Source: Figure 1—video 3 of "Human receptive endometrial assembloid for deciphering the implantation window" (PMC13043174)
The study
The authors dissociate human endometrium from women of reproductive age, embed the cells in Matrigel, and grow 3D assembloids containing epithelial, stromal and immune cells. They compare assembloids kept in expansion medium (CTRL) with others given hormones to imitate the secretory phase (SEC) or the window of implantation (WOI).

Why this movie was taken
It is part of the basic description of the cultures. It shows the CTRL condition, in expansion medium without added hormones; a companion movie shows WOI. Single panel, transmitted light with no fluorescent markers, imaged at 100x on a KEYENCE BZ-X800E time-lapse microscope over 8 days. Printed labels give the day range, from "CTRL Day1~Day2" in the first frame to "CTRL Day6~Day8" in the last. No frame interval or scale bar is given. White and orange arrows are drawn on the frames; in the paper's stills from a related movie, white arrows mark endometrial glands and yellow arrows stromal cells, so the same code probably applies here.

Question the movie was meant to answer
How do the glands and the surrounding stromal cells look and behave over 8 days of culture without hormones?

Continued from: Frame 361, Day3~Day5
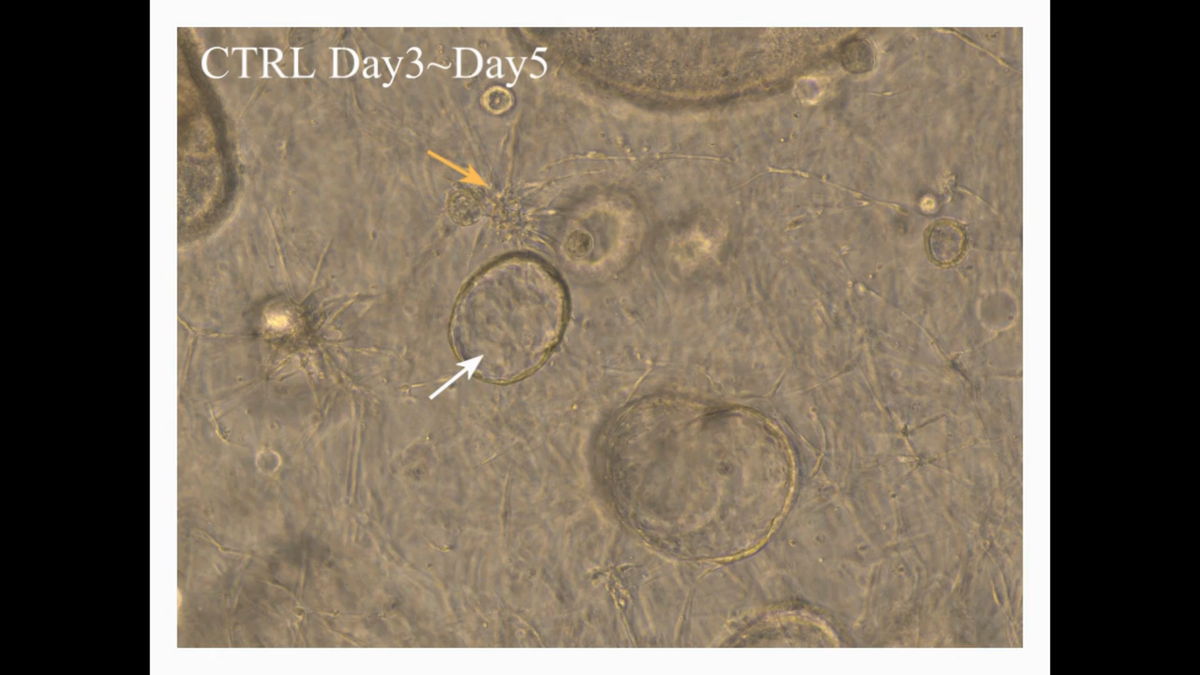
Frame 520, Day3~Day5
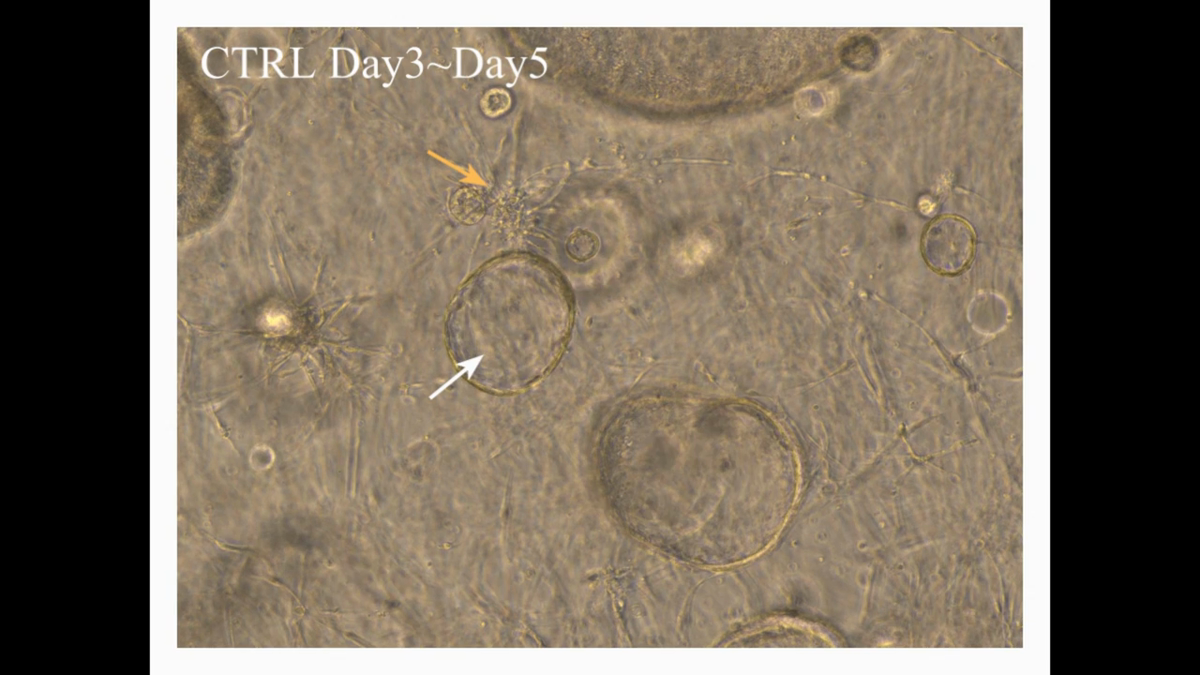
The glands keep inflating together, the smallest fastest for their size. The gland at the chain's far end widens by roughly a quarter, which would about double its volume if it is spherical, while the white-arrow gland gains about a tenth or less and the lower gland only a few percent. In absolute terms these diameter gains are similar, as expected if each patch of epithelium secretes fluid at a comparable rate.

The big cyst's wall advances, mostly in the first half of the interval, and again carries the bright body beside it outward by almost the same distance, so cyst and adjacent matrix move as one. The granular sphere overlapping the hazy gland gains a distinct rim and paler interior; its contents change from moment to moment, so it may be opening a lumen, its cells may be rearranging, or focus may be shifting.

The stromal clusters and chain stay anchored. Spindles beside the lower gland look longer, but sharper focus could explain that.

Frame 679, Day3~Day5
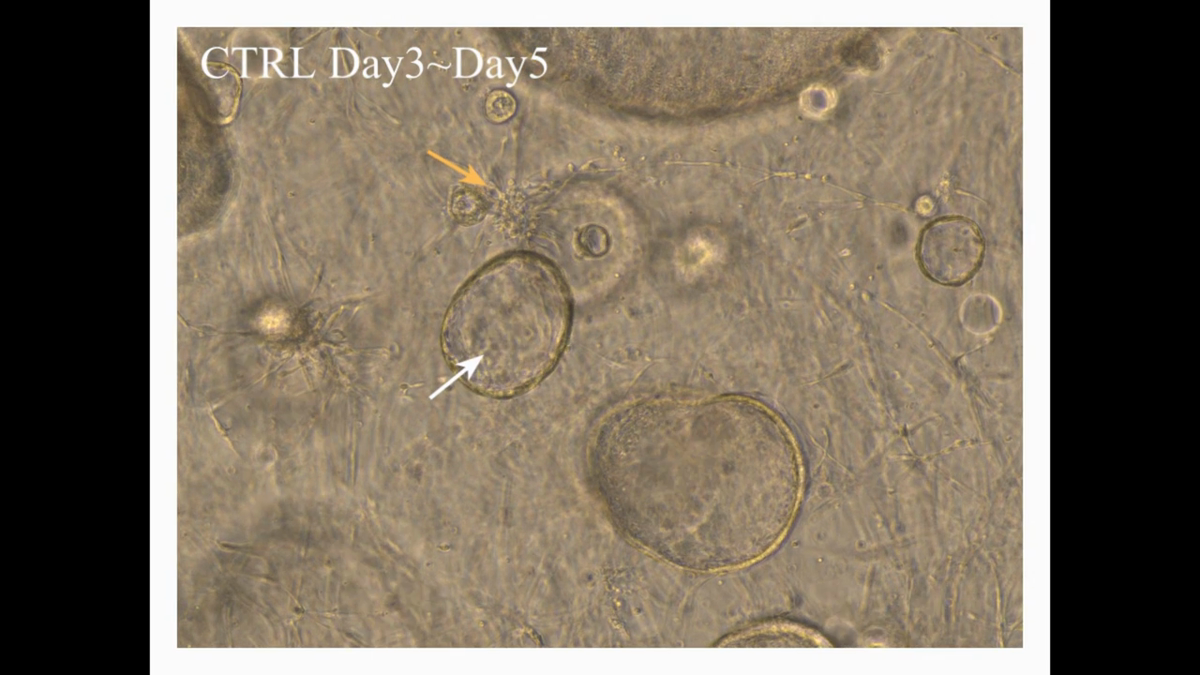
Inflation becomes selective. The gland at the chain's far end gains roughly a sixth in diameter and rounds up, while the lower gland widens by about 5% and keeps its indented upper wall, so the indentation is probably a stable fold or lobe rather than a passing effect. The big cyst has nearly stalled: its lower wall and the bright body beside it advance only slightly and then hold.

The white-arrow gland reshapes more than it grows: over the first half of the interval its upper-left flank flattens, then it holds as a tilted oval. This weakens my earlier idea that luminal pressure was rounding it. Uneven wall growth or matrix resistance could tilt it, and stromal pull is possible but not shown.

The small sphere overlapping the hazy gland has a clear, off-centre cavity bounded by a thick cap of cells on one side. The cap lies now on one flank, now below, now on the opposite flank, while the rim stays sharp. This fits the whole sphere turning, as forming mammary acini are known to do (PMC4686989), better than repeated remodelling of its lumen, although cell rearrangement is not excluded.

The stromal cluster centres stay put. Fewer sharp processes radiate from the left cluster, but retraction cannot be separated from defocus.

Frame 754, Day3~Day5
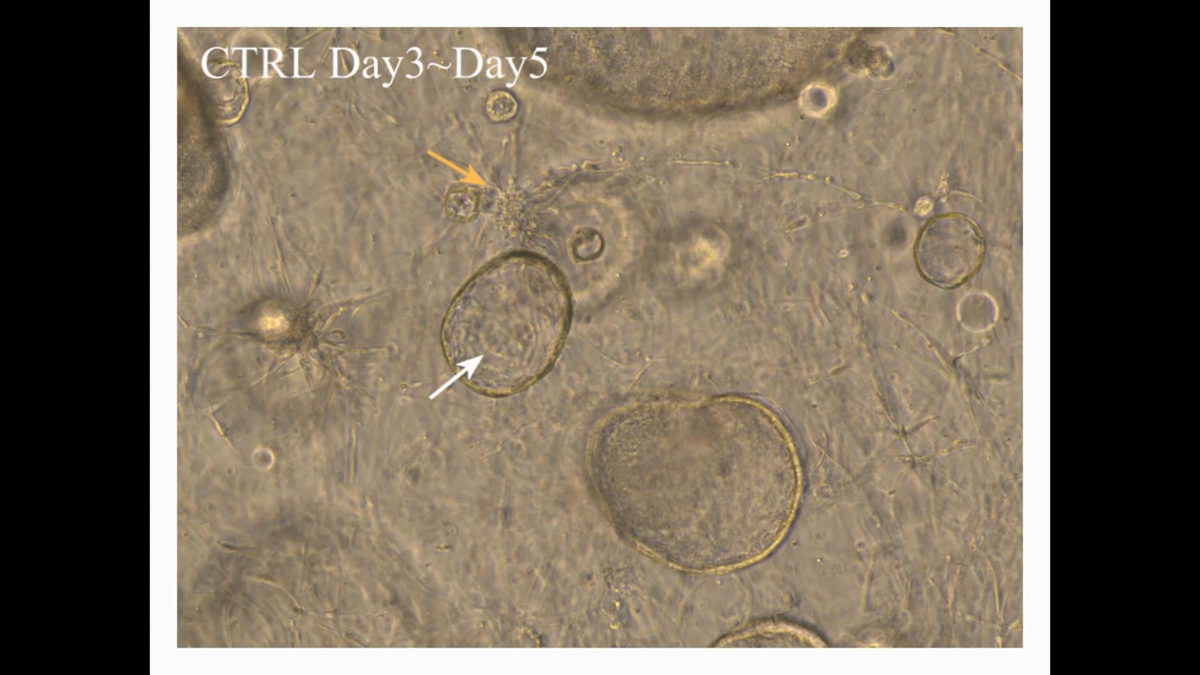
Gland growth remains selective and small. The gland at the chain's far end gains only about 5% in diameter, while the white-arrow gland holds its tilted oval, the big cyst's wall stays where it was and the lower gland stops widening, its right wall even easing inward slightly. A small fluid loss, drift or focus could explain that retreat. Continued growth in the smaller gland suggests local differences in secretion, wall growth or matrix resistance.

The small sphere overlapping the hazy gland barely grows, but its thick cap and the partition bounding its cavity keep changing orientation as it shifts slightly, and the cap passes from below to above the cavity. This strengthens the case for whole-sphere rotation, though cell rearrangement remains possible.

The left stromal cluster again shows sharp radiating processes, so their earlier loss was probably defocus rather than retraction. The pale, round body below it, present since Day 2, comes into sharper focus without moving, so it is not a cell newly detached from the cluster.

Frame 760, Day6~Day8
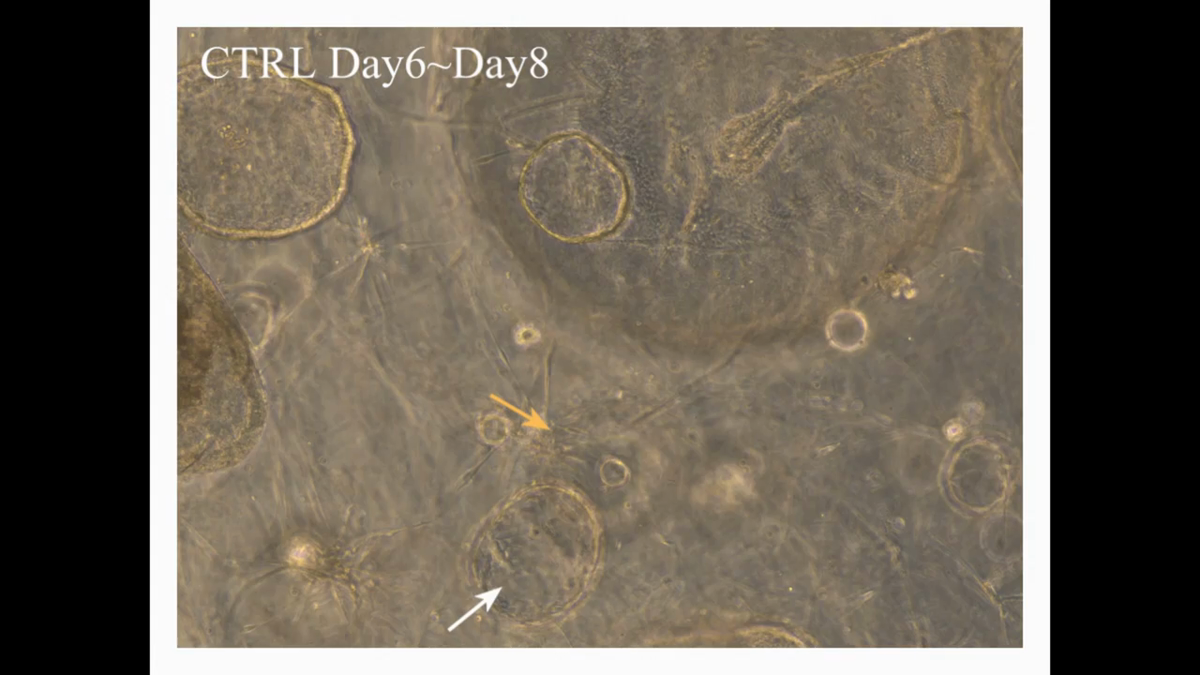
The glands that could be followed through Day 3~Day 5 have mostly held their size into Day 6~Day 8, while glands returning to view have grown since Day 2. The view is re-centred again, so I use the stromal clusters as references. The white-arrow gland keeps nearly the same diameter and looks slightly rounder, while the big cyst's lower wall and the bright body beside it have hardly advanced. Fluid secretion may now be balanced by leak, wall tension or matrix resistance. In contrast, the upper left-margin gland reaches much closer to its neighbouring stromal cluster than on Day 2, and the gland overlapping the big cyst is at least a third wider; when they grew is not shown. The lower left-margin gland's edge has moved outward modestly.

The small spheres beside the orange arrow and over the hazy gland now enclose clear, undivided centres without clear enlargement. In the second, rotation that turns the thick cap out of profile would look like this. The chain-end gland shows a double contour, from defocus or epithelium drawing away from the matrix.

The stromal clusters keep their arrangement, supporting long-term anchorage. Long strands now show between the orange-arrow cluster and the big cyst, probably extended stromal processes or tensioned matrix. Fewer sharp spindles elsewhere do not establish cell loss, because focus and lighting changed.

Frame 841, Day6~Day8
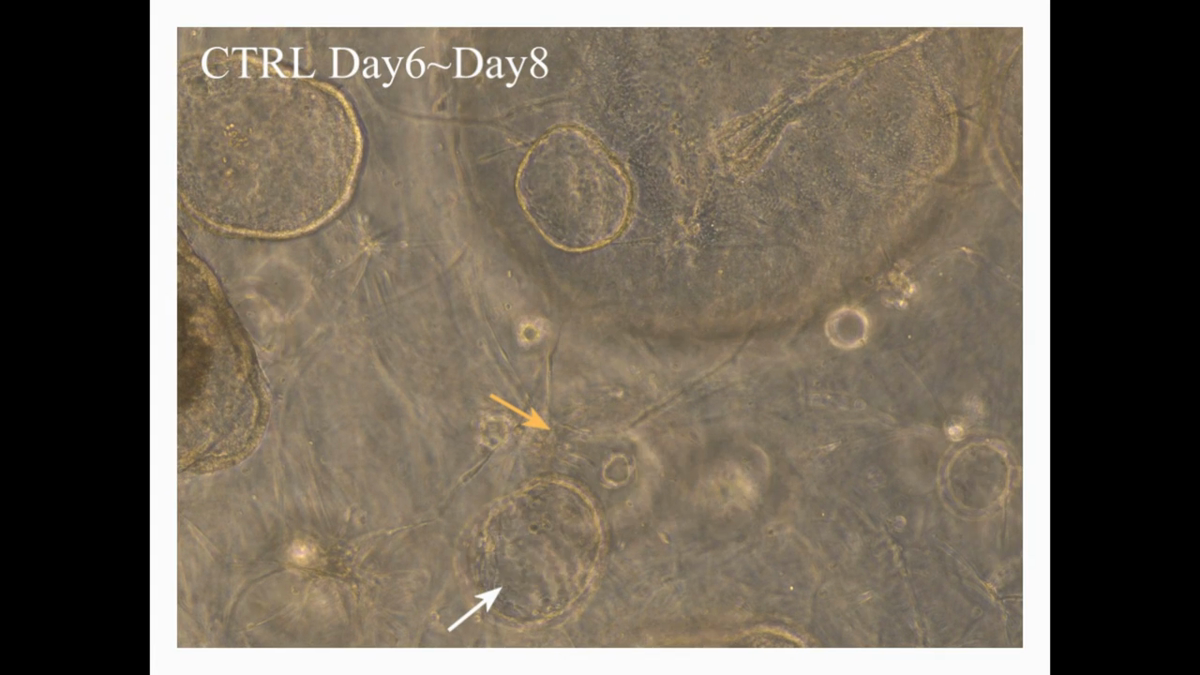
Gland inflation continues, but only in some glands. The gland overlapping the big cyst enlarges gradually, by roughly 15% along its long axis and less across it, becoming a slightly elongated oval. The upper gland at the left margin also pushes its free edge outward while the stromal cluster beside it stays put, which argues against drift. Both fit continued fluid secretion with added or stretched wall. The white-arrow gland gains only a few percent, within what focus could produce, and the big cyst neither expands clearly nor pushes the bright body beside it farther out. Leak or wall tension may now offset secretion there.

The chain-end gland still shows two concentric contours at nearly unchanged size. They keep a similar spacing all round, which fits a defocused wall better than epithelium peeling away from matrix. The small sphere over the hazy gland changes outline repeatedly without lasting growth, and a bright thickening appears on one side of its rim and then the other, as continued rotation would produce.

The stromal clusters keep their positions, and the strands toward the big cyst persist, consistent with stable anchorage.

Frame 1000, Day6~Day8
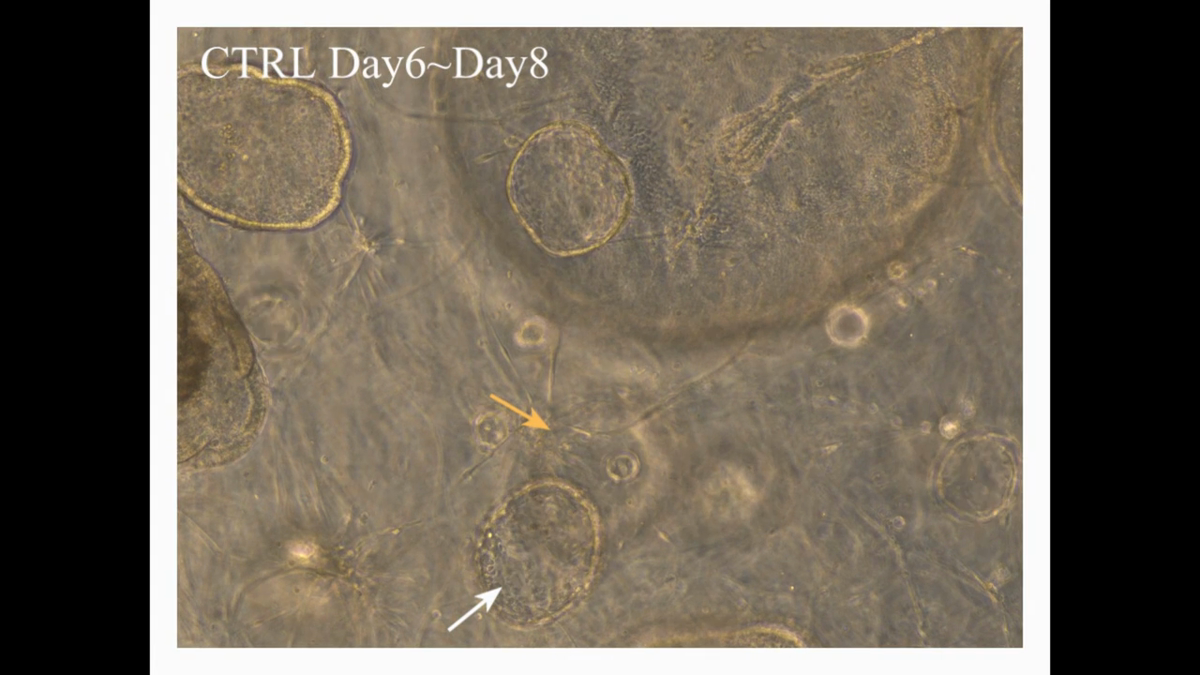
Two glands now lose volume or wall tension while two others keep growing. The upper gland at the left margin stops advancing early in the interval, then eases its free edge steadily inward, and a shallow dent gradually forms and persists in its smooth wall, facing the nearby stromal cluster. Its rim looks thicker, as expected if some fluid leaked and the epithelium relaxed or buckled. The stromal cluster beside it does not stay put: once the edge is retreating it is drawn toward the gland, about a third as far as the edge retreats, while the distant left cluster hardly moves. Drift cannot explain that difference. The shrinking gland is probably pulling stroma and matrix along with its wall, although stromal contraction could contribute.

The white-arrow gland narrows by roughly a tenth with little loss of length. Its wall looks thicker, and individual cells show along its left side, fitting partial deflation, although focus exaggerates this.

The gland overlapping the big cyst widens by about 5%, and the chain-end gland also enlarges, by roughly a tenth or more, while the big cyst's lower wall holds. Gland growth is therefore partly reversible and not synchronized. The stroma keeps its main anchors and strands.

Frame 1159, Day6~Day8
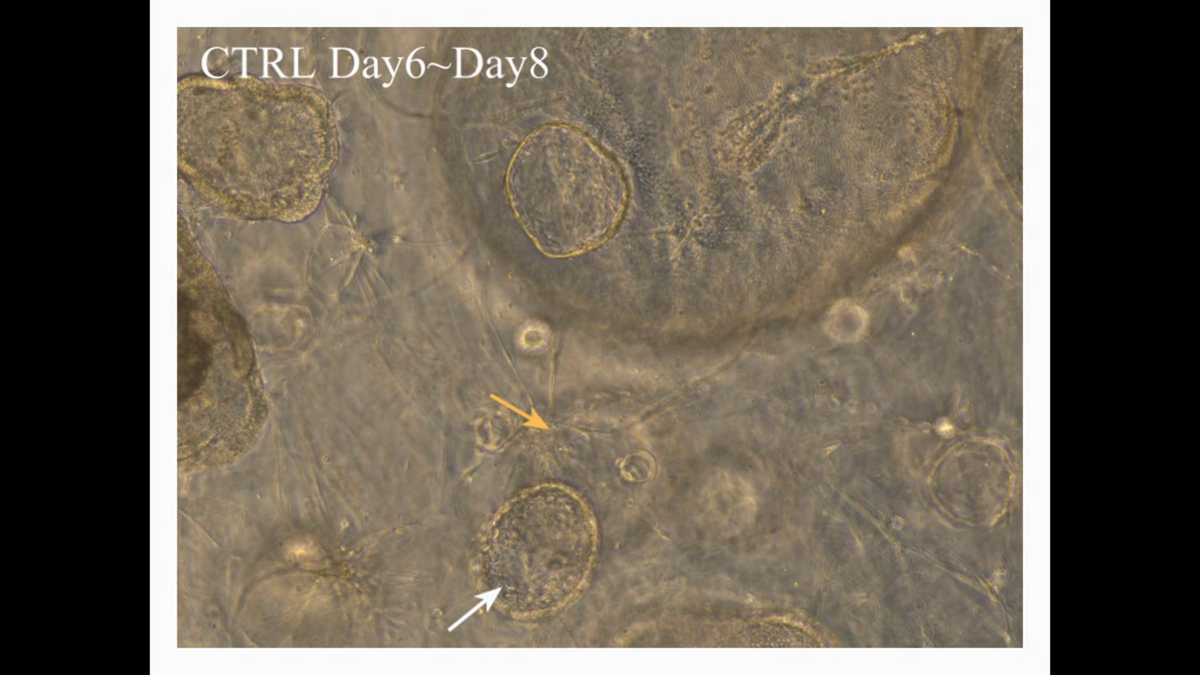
The upper left-margin gland is now deflating clearly, confirming the earlier hint. Its dent deepens into a notch, the outline becomes scalloped, and the wall thickens into a broad, granular band; the free edge retreats for the first two thirds of the interval and then holds. Epithelium stretched by luminal fluid would thicken and fold this way if fluid leaked or was reabsorbed. In pancreatic organoids, making the epithelium permeable is enough to collapse the lumen (PMC12807866). Active contraction could add to it, and death cannot be excluded. The edge is still sharp, so defocus does not explain the shape change.

The stromal cluster beside it moves a little farther toward the gland, but less than the edge retreats, and fine strands span the widening gap. They probably are stromal processes or matrix fibres drawn taut. The lobe they approach protrudes beside the notch, so tethering there fits better than my earlier idea of the gland simply losing tension.

The white-arrow gland also shortens by under a tenth and looks more granular. In contrast, the lower gland advances its visible upper wall toward the white-arrow gland and pushes nearby specks ahead of it, and the chain-end gland enlarges slightly. The gland overlapping the big cyst holds its size, so deflation is not culture-wide.

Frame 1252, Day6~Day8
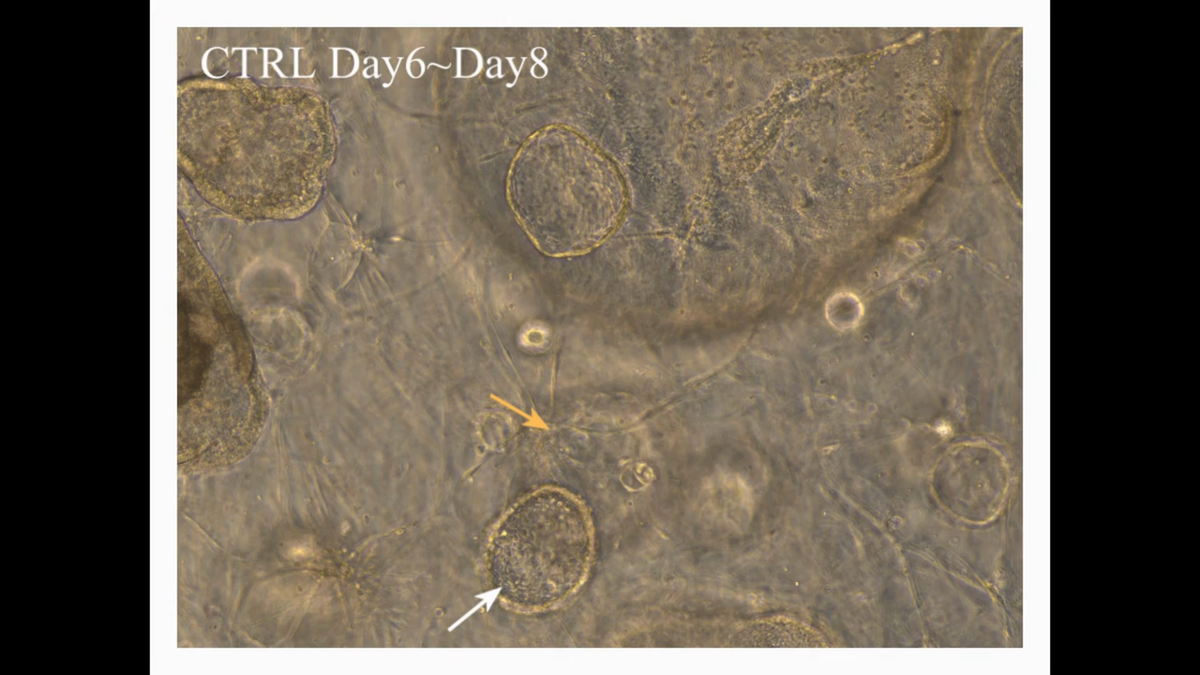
Deflation has probably now reached the big cyst. Its lower wall gradually retreats and its left and right sides both ease inward by a small amount. Opposite movements around stationary stromal clusters argue against drift, though a focal shift may contribute. The bright body beside the wall moves back with it, by about as much as the adjacent wall, the reverse of its earlier outward ride, as expected if wall and matrix are mechanically coupled. Stromal fibres between the cyst and the upper left-margin gland also ease slightly back toward the cyst. A long strand from the orange-arrow cluster toward the cyst stands out more continuously, perhaps because it is being drawn taut.

The white-arrow gland loses slightly under a tenth in both axes and keeps a thick, granular wall, so its shrinkage continues. The chain-end gland narrows by about a tenth, reversing its last gain. The upper left-margin gland's free edge has stopped retreating and keeps its lobed outline, while the gland overlapping the big cyst holds its size. Leak or reabsorption may now exceed secretion in several glands; ageing cultures or declining cell health could be responsible, but neither is shown.

The small sphere over the hazy gland now turns conspicuously: its thick cap of cells lies above the cavity, then below, above again and to one side, around a sharp rim. Whole-sphere rotation explains this better than repeated opening and closing of a lumen.

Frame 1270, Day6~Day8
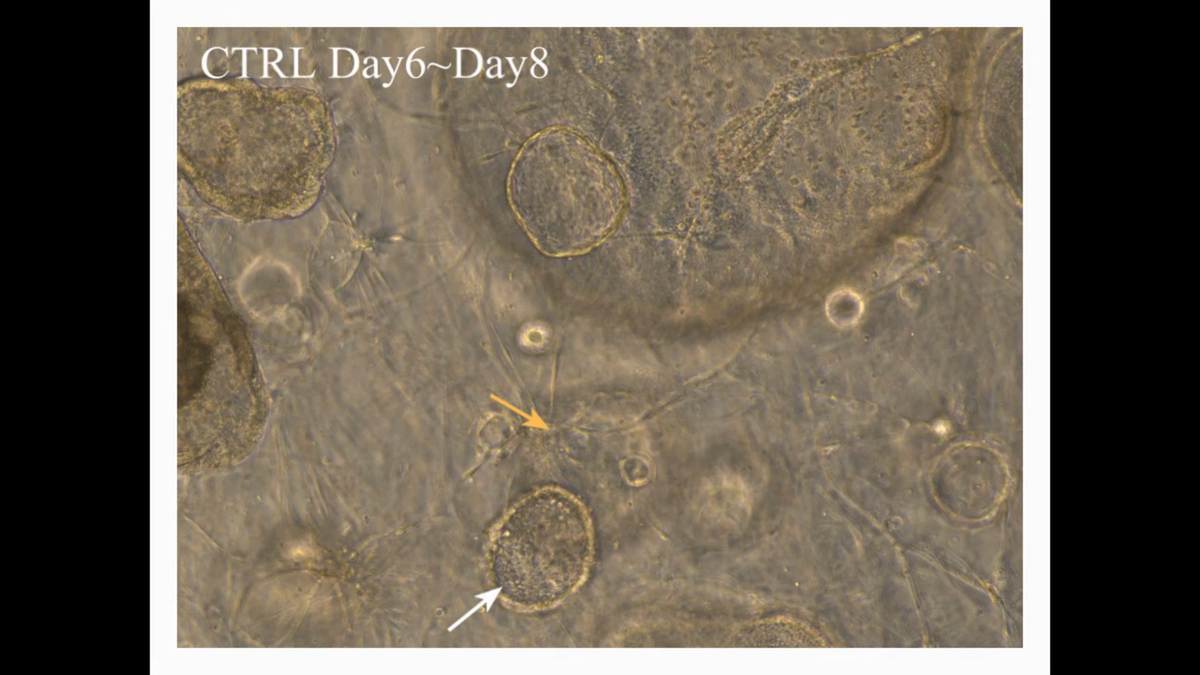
Deflation continues at much the same pace, and the small changes reflect a short interval rather than a new balance. The big cyst's lower wall and the bright body beside it ease inward by about what their earlier rate predicts, and the white-arrow gland loses a further percent or two while keeping its thick, granular wall. Fluid loss therefore probably still exceeds secretion in both. The chain-end gland holds its diameter.

The upper left-margin gland has already finished most of its retreat. It keeps its size, lobed outline and the step in its upper wall, which was there before, so no new fold is clear. Folding fits a wall with surplus area over reduced luminal volume, though local contraction is possible.

The small sphere over the hazy gland began this interval with a thick cap and partition on one side; the cap then lies lower on the rim, leaving a more open centre. Continued rotation explains the partition coming and going without any loss of the lumen, although cell rearrangement or focus could contribute.

The stromal clusters and long strands stay anchored.

